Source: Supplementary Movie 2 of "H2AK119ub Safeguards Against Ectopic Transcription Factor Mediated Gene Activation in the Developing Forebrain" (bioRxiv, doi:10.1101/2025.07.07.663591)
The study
The authors use mice and mouse embryonic stem cells (ESCs, E14TG2a line) carrying Ring1b I53A/I53A, a mutation that impairs the catalytic activity of RING1B, an enzyme that adds ubiquitin to histone H2A. They compare mutant and wild-type (Ring1b +/+) cells as these are directed towards a neural fate.

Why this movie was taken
It is one of three movies cited together for the ESC differentiation experiment. ESCs were plated on gelatin, LIF was withdrawn, and they were kept in neural differentiation medium (with B27 and N-2) for up to 14 days without passaging. The movie is a single greyscale transmitted-light view of a live culture, with no fluorescent marker. The caption gives only the movie number, and the frames carry no label, clock or scale bar. Genotype (mutant or wild type) is therefore unsure, as are the exact day of differentiation (probably late, around day 14), frame interval and magnification.

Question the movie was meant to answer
What do the cells and structures in the differentiating culture look like, and how do they behave during the recording?

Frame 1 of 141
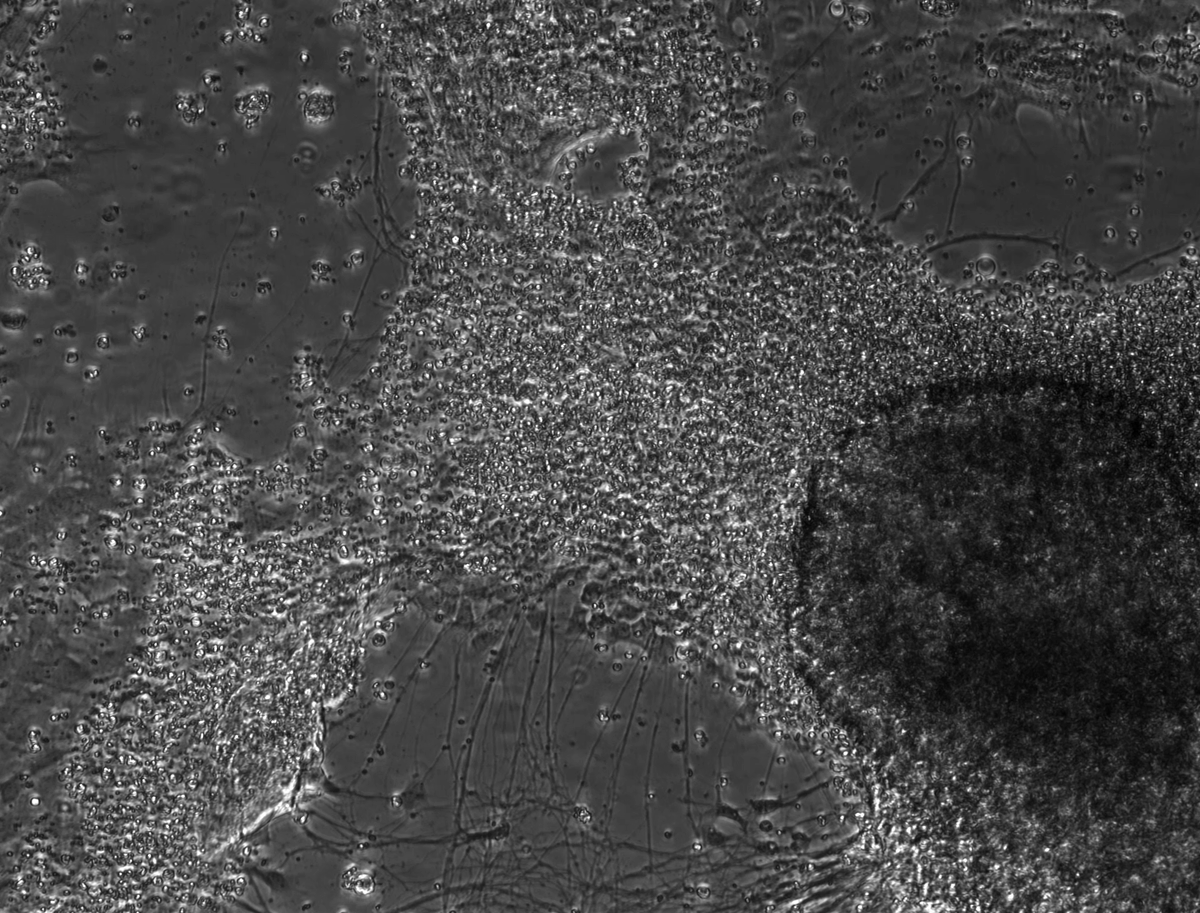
This culture descends from mouse ESCs that have been released from self-renewal by LIF withdrawal and steered by B27/N-2 medium towards neural progenitors and then neurons and glia. RING1B, within Polycomb repressive complex 1, places H2AK119ub on chromatin and helps keep developmental genes silent until they are needed. The experiment asks how cells commit and organise when that activity is weakened, but this field's genotype is unknown.

The culture is already well differentiated in form. Cells have piled into a dense, multilayered sheet that branches around bare substrate, and one region has grown into a rounded mass so thick that it blocks most of the transmitted light. Across the open gap beside it, cells extend long, thin processes, many running nearly parallel from the sheet's edge into a tangled network with a few cell bodies. These are probably neurites, some bundled together, although without a marker glial or other elongated cells remain possible. Their straightness and the sheet's concave, taut-looking margins suggest that the tissue is under tension. Many small, round, refractile bodies on and around the sheet are probably dying cells and fragments, as expected after long culture without passaging. One frame cannot show whether anything moves, contracts or grows.

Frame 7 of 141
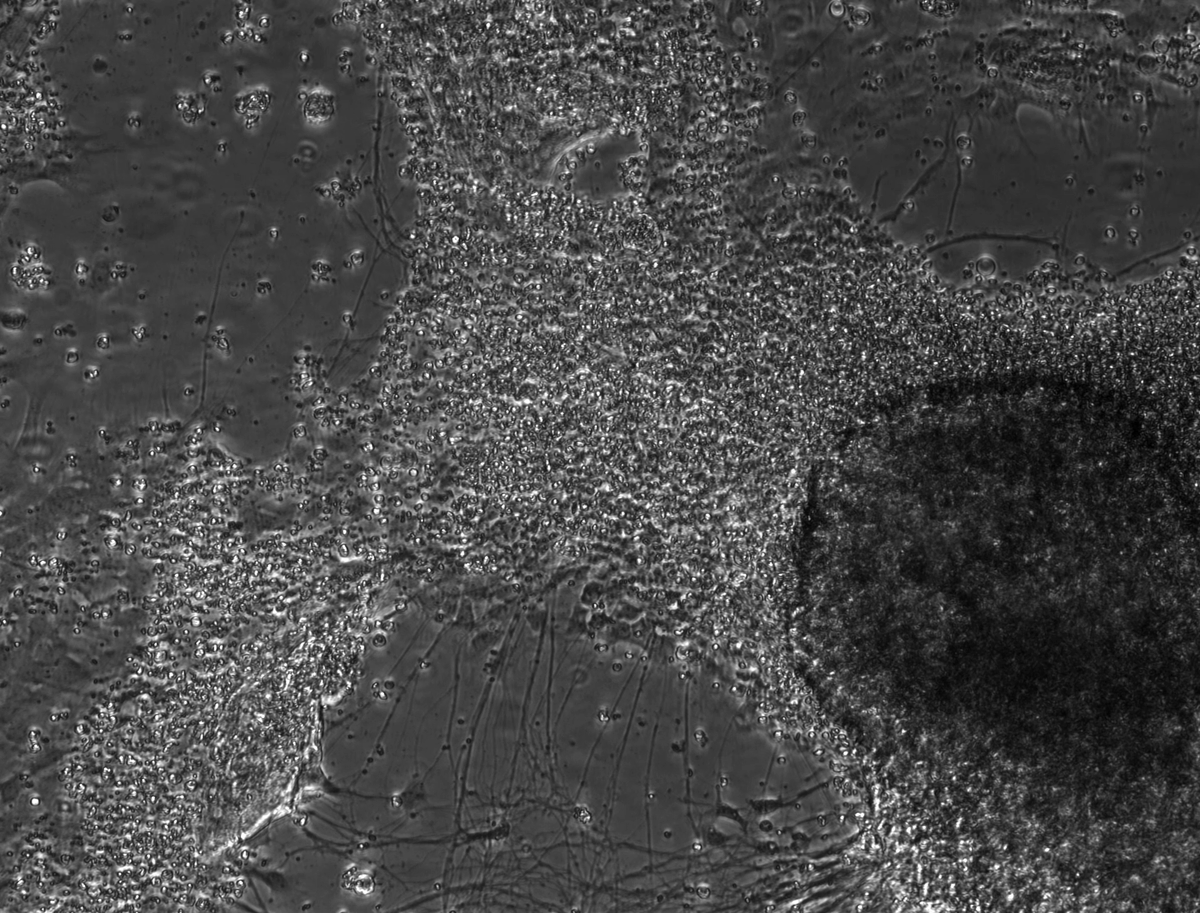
One arm of the sheet is settling while the rest of the culture holds still. In the arm bordering the neurite-spanned gap, the cells at its upper end creep up along the arm by less than half a cell diameter, deeper cells move the opposite way, and a notch in the free margin shifts slightly up with the upper cells. The movement slows with each frame and has almost stopped by the end. The thick mass, the presumed neurites and the round refractile bodies keep their positions, so this is not stage drift or a focus change, and most of the round bodies are probably stuck to cells or substrate.

The two ends of the arm are moving apart, so the tissue is lengthening. A decelerating return of this kind is what elastic tissue does when an active pull has just ended and stretched neighbours draw it back, so the arm may have contracted shortly before the recording began. A one-off release of tension, such as a lost adhesion, could look the same. No growth, migration or division is visible, which may only mean that the recording is short.

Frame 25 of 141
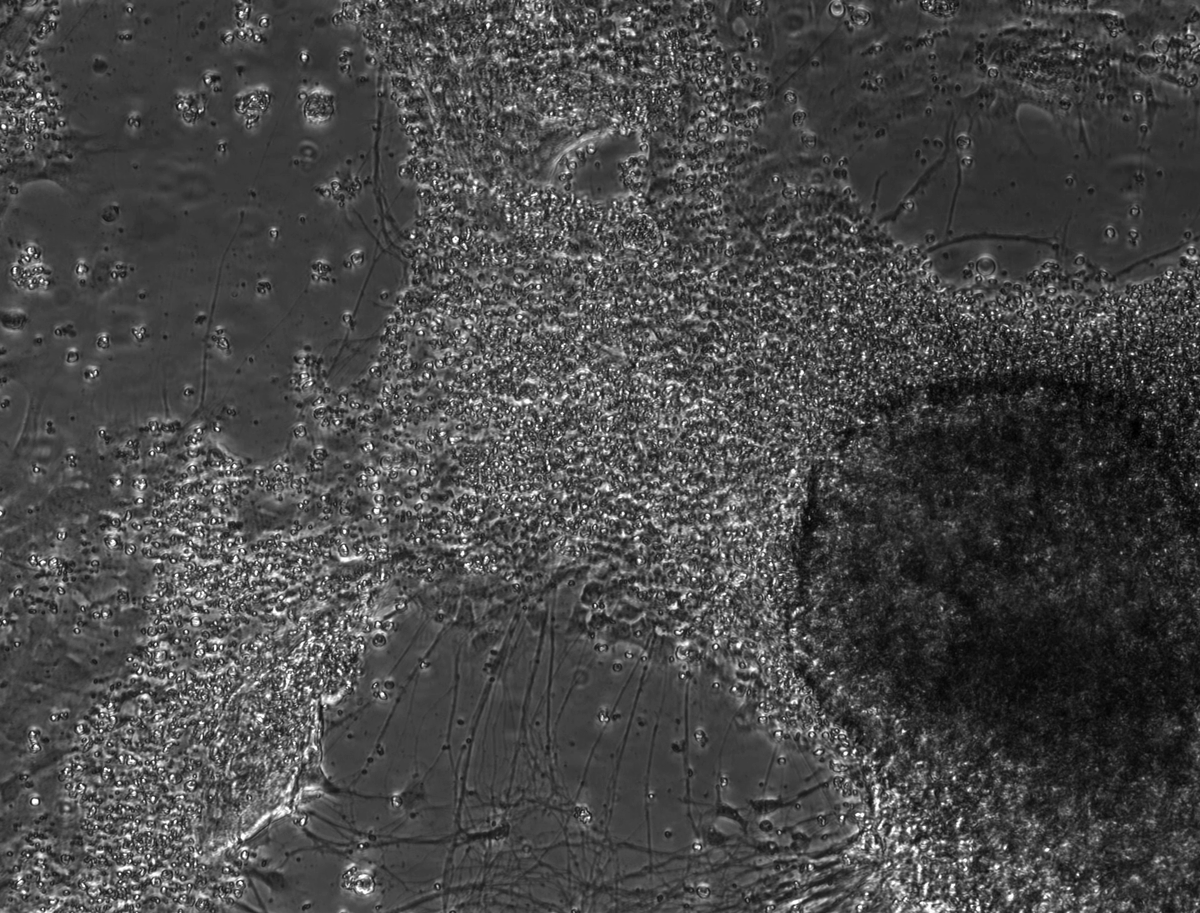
The culture comes to mechanical rest over this interval. The slow recoil of the arm beside the gap fades out, with its upper cells and marginal notch covering only a last small fraction of a cell diameter before they hold still. The central sheet keeps the same pattern of packed cells, and the small opening within it and the process bundle along its side hold their shape. The presumed neurites spanning the gap neither lengthen, retract nor buckle, so their attachments and the tension on them, if any, appear to be in balance. No cell can be seen dividing, migrating or newly rounding up.

Movement that dies away to a stable position argues against progressive retraction of the arm and suits a return to resting length after an earlier pull. Nothing here shows what that pull was. Growth and differentiation could also be continuing too slowly to show, or inside cells where transmitted light cannot report them.

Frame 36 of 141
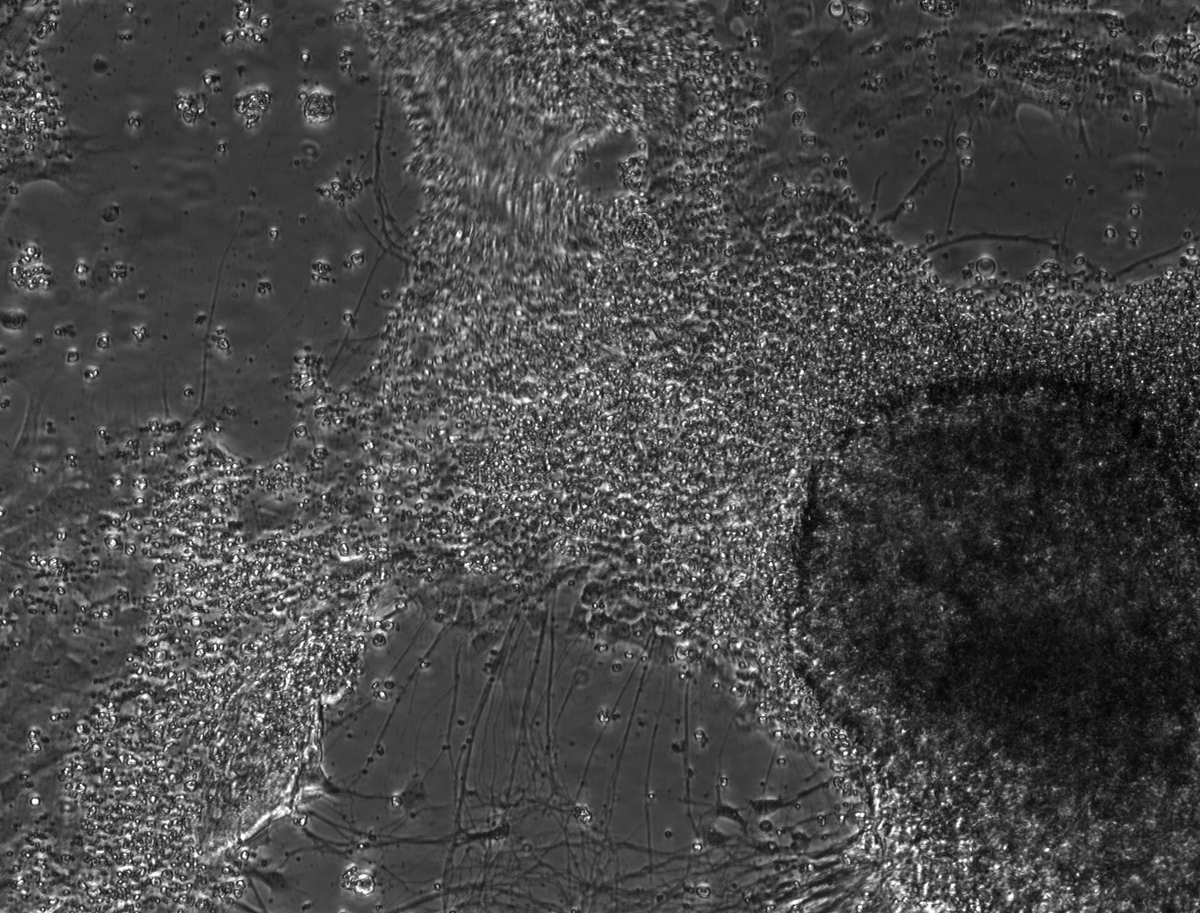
A patch of the sheet suddenly contracts, most likely by a muscle-like twitch. The cells in the arm between the open substrate and the small opening hold still until almost the end of the interval, then smear into streaks running roughly along the arm. They are therefore moving appreciably within a single exposure, much too fast for migration or neurite growth. The arm's free margin shifts slightly inward and the opening's near lip is displaced and blurred, while the thick mass, the far neurites and the loose bodies on the bare substrate stay sharp. That rules out a stage jolt and makes fluid flow unlikely.

Many cells moving together suggests electrically coupled, calcium-triggered actomyosin shortening, with passive neighbours dragged along. Cardiomyocyte-like cells are the leading guess. Skeletal or smooth muscle is possible, and spontaneously contracting skeletal myotubes have appeared in human pluripotent cultures meant to be neural (PMC4672046). Such cells would be off-lineage here. Weakened PRC1 repression could permit them, as loss of the PRC1 subunit RYBP derepresses muscle-related genes during neural differentiation of mouse ESCs (PMC10630410), but genotype is unknown. One twitch does not establish rhythm.

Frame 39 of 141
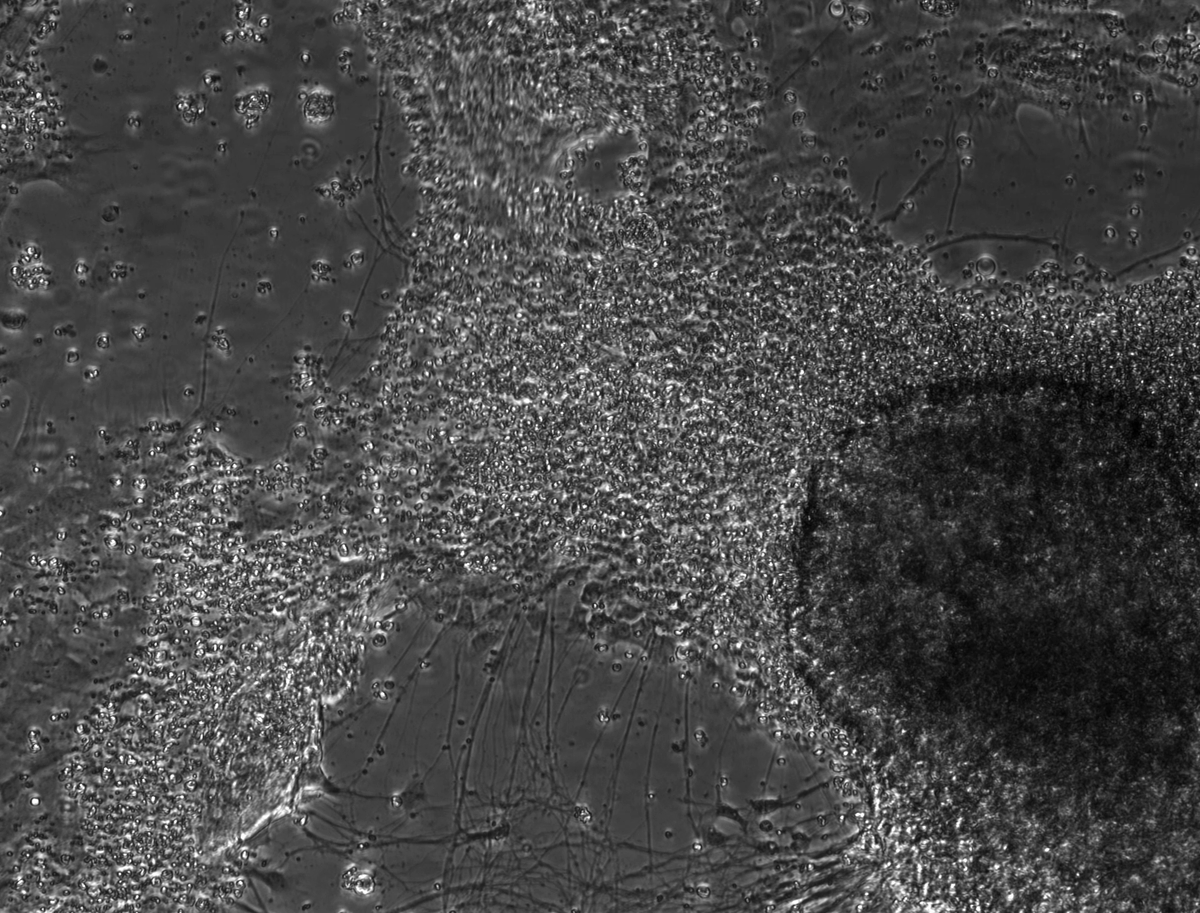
The contracting patch passes through the peak of its twitch and starts to relax. At peak, cells have been drawn in by up to about two cell diameters towards tissue beside the opening, while those across the opening are pulled the opposite way to meet them. The tissue along the free margin and in the central sheet is stretched, so the active cells probably lie beside the opening and drag passive neighbours. The smeared cells become briefly sharp there, as expected where shortening gives way to lengthening, then streak again along the same axis. A compact bright cell or fragment in the arm drifts back over the next two frames, which supports recoil over a second pull. The lip of the opening is still soft, so the return is incomplete.

A fast pull with a slower release fits calcium-triggered muscle contraction, with force falling as calcium is pumped back into stores and stretched neighbours recoil. Cardiomyocyte-like cells remain the leading guess. The thick mass and distant neurites do not move, so force stays local.

In the final frame the lower arm, beside the neurite-spanned gap, begins to blur along its length. That could be recoil or the start of movement of its own.

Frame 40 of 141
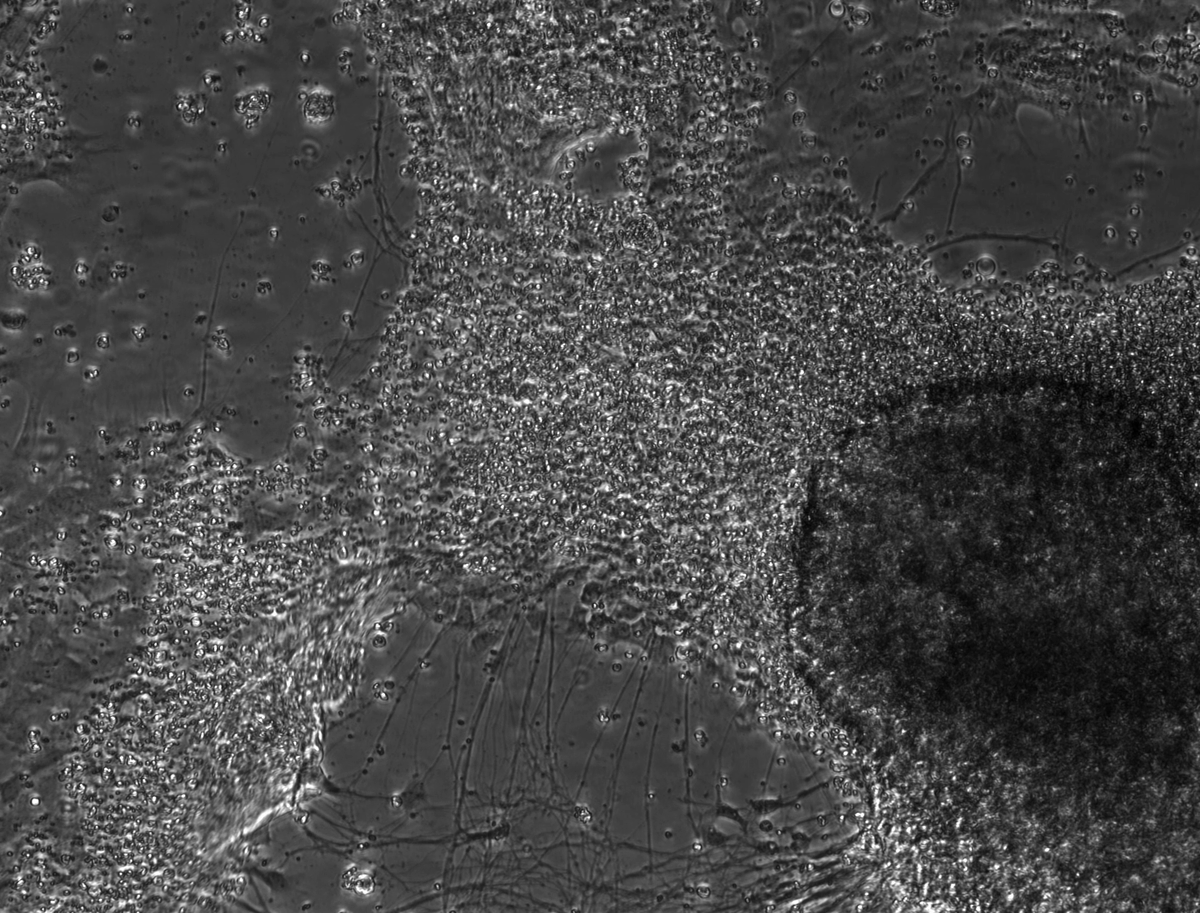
A second contractile patch is now moving, in the lower arm of the sheet beside the gap spanned by neurites, while the first patch settles. Cells in the lower arm, already slightly smeared in the previous frame, now streak strongly along the arm. A notch in its free margin and the upper cells shift down the arm, away from the first patch, while the deeper cells move up it to meet them. Beside the small opening the streaks have mostly cleared and the lip is sharper, as expected near the end of relaxation.

Two ends drawing together show that the lower arm is shortening itself. Recoil from the first patch cannot explain it, because that pull tugged this arm only slightly upward, and the arm has now gone far past its resting position in the other direction. The tissue between the patches stays largely sharp and is merely drawn a little towards whichever patch is pulling. A delayed signal through gap-junction-coupled cells, or independent firing by two groups of muscle-like cells, fits better. The neurites stay straight and still, so little of the force reaches them. This is activity in a second place, not yet a repeat beat.

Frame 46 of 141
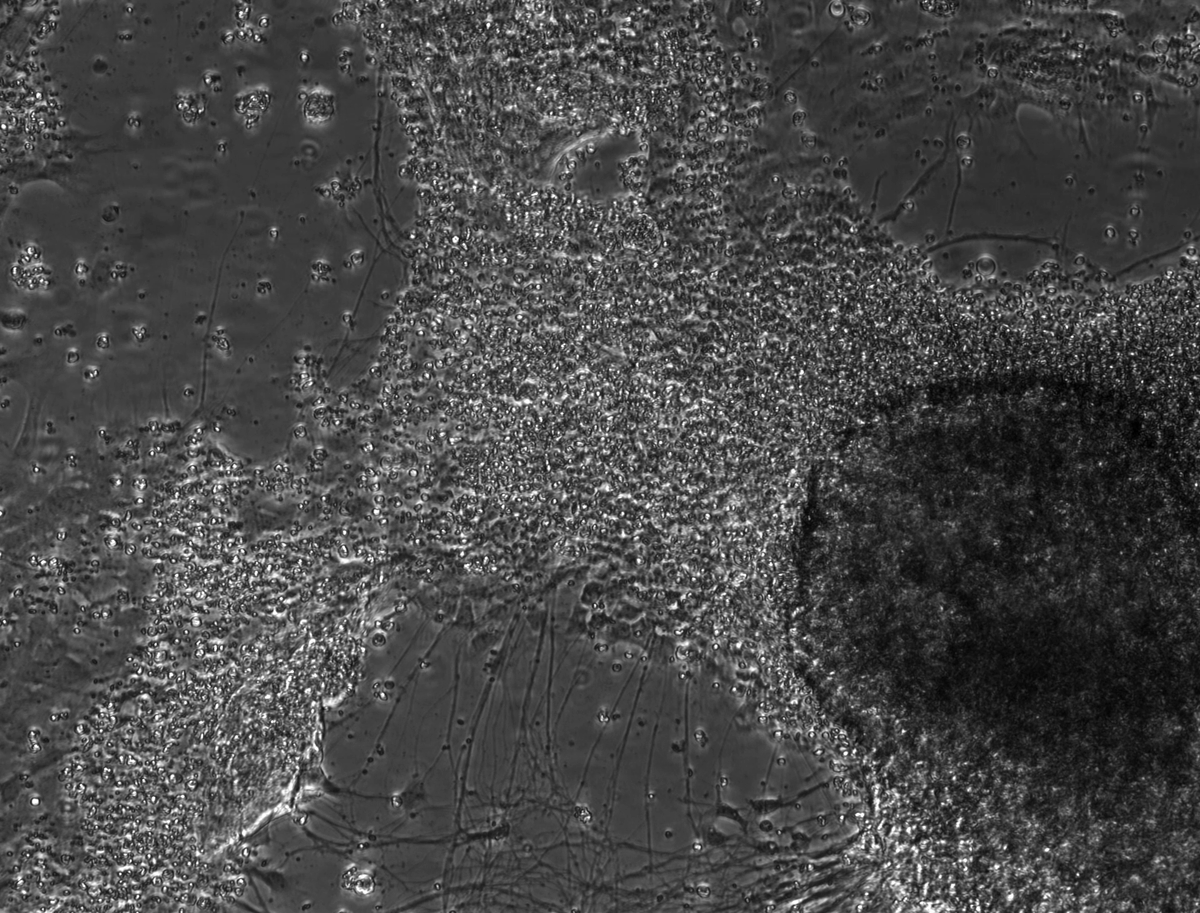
The lower arm reaches full shortening and then lengthens again, while the first patch has nearly finished relaxing. The arm's cells go from strong streaks to mostly sharp outlines in the very next frame, because they are near the end of the pull, not because they are at rest. The marginal notch is held about one cell diameter down the arm for two frames and then moves steadily back. By the end it has regained about three quarters of that distance, and the upper cells about two thirds, so relaxation is still under way. Beside the small opening the lip is sharp again and only a trace of displacement remains.

The steady return favours reversible contraction over lasting retraction. In muscle, calcium would now be being pumped back into stores, letting myosin release actin while stretched neighbours and adhesions restore length; here that remains inference. The lower arm releases much more slowly than the first patch did, which suggests slower calcium clearance, less stretched neighbours or a different cell maturity. The close timing of the two twitches fits delayed coupling, but one paired event cannot exclude coincidence. The neurites across the gap keep their shape.

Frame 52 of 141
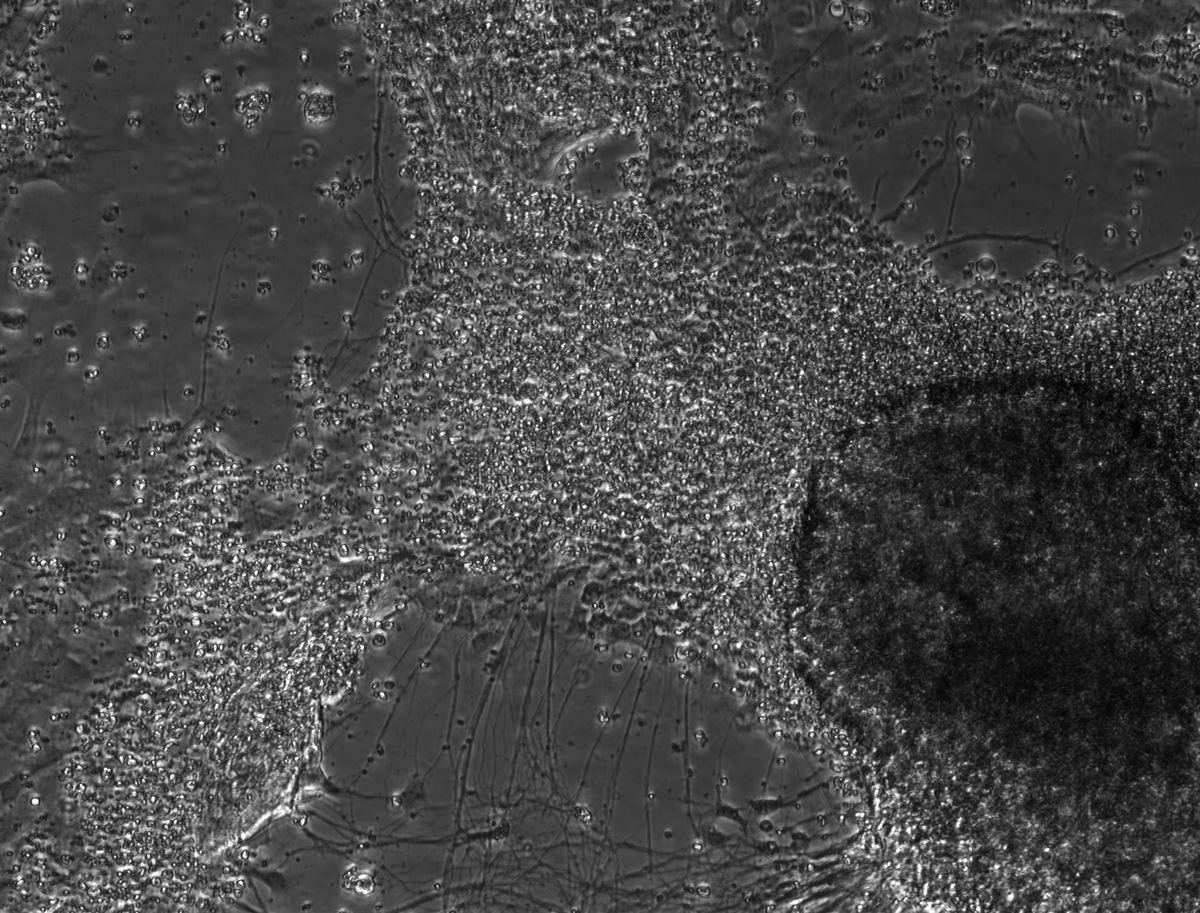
The lower arm completes its slow recoil and both patches come to rest, with no second beat and no new site joining in. Its upper cells, still about a third of the way from their resting position at the start, glide back up the arm at a falling speed too slow to smear them strongly, and the marginal notch regains its starting place. The cells beside the small opening creep only a trace further towards rest. The pull was therefore fully reversible.

A slow tail of this kind fits muscle-like cells whose remaining crossbridges detach as calcium falls, with stretched neighbours and adhesions supplying the restoring force. If these are muscle-like cells, their membranes are probably near resting potential, either drifting slowly towards the next firing or waiting for a trigger. The long quiet stretch before the first twitch makes a pause unsurprising and does not argue against excitability; it could be the gap in a slow rhythm or the end of a sporadic event. The presumed neurites neither move nor change shape.

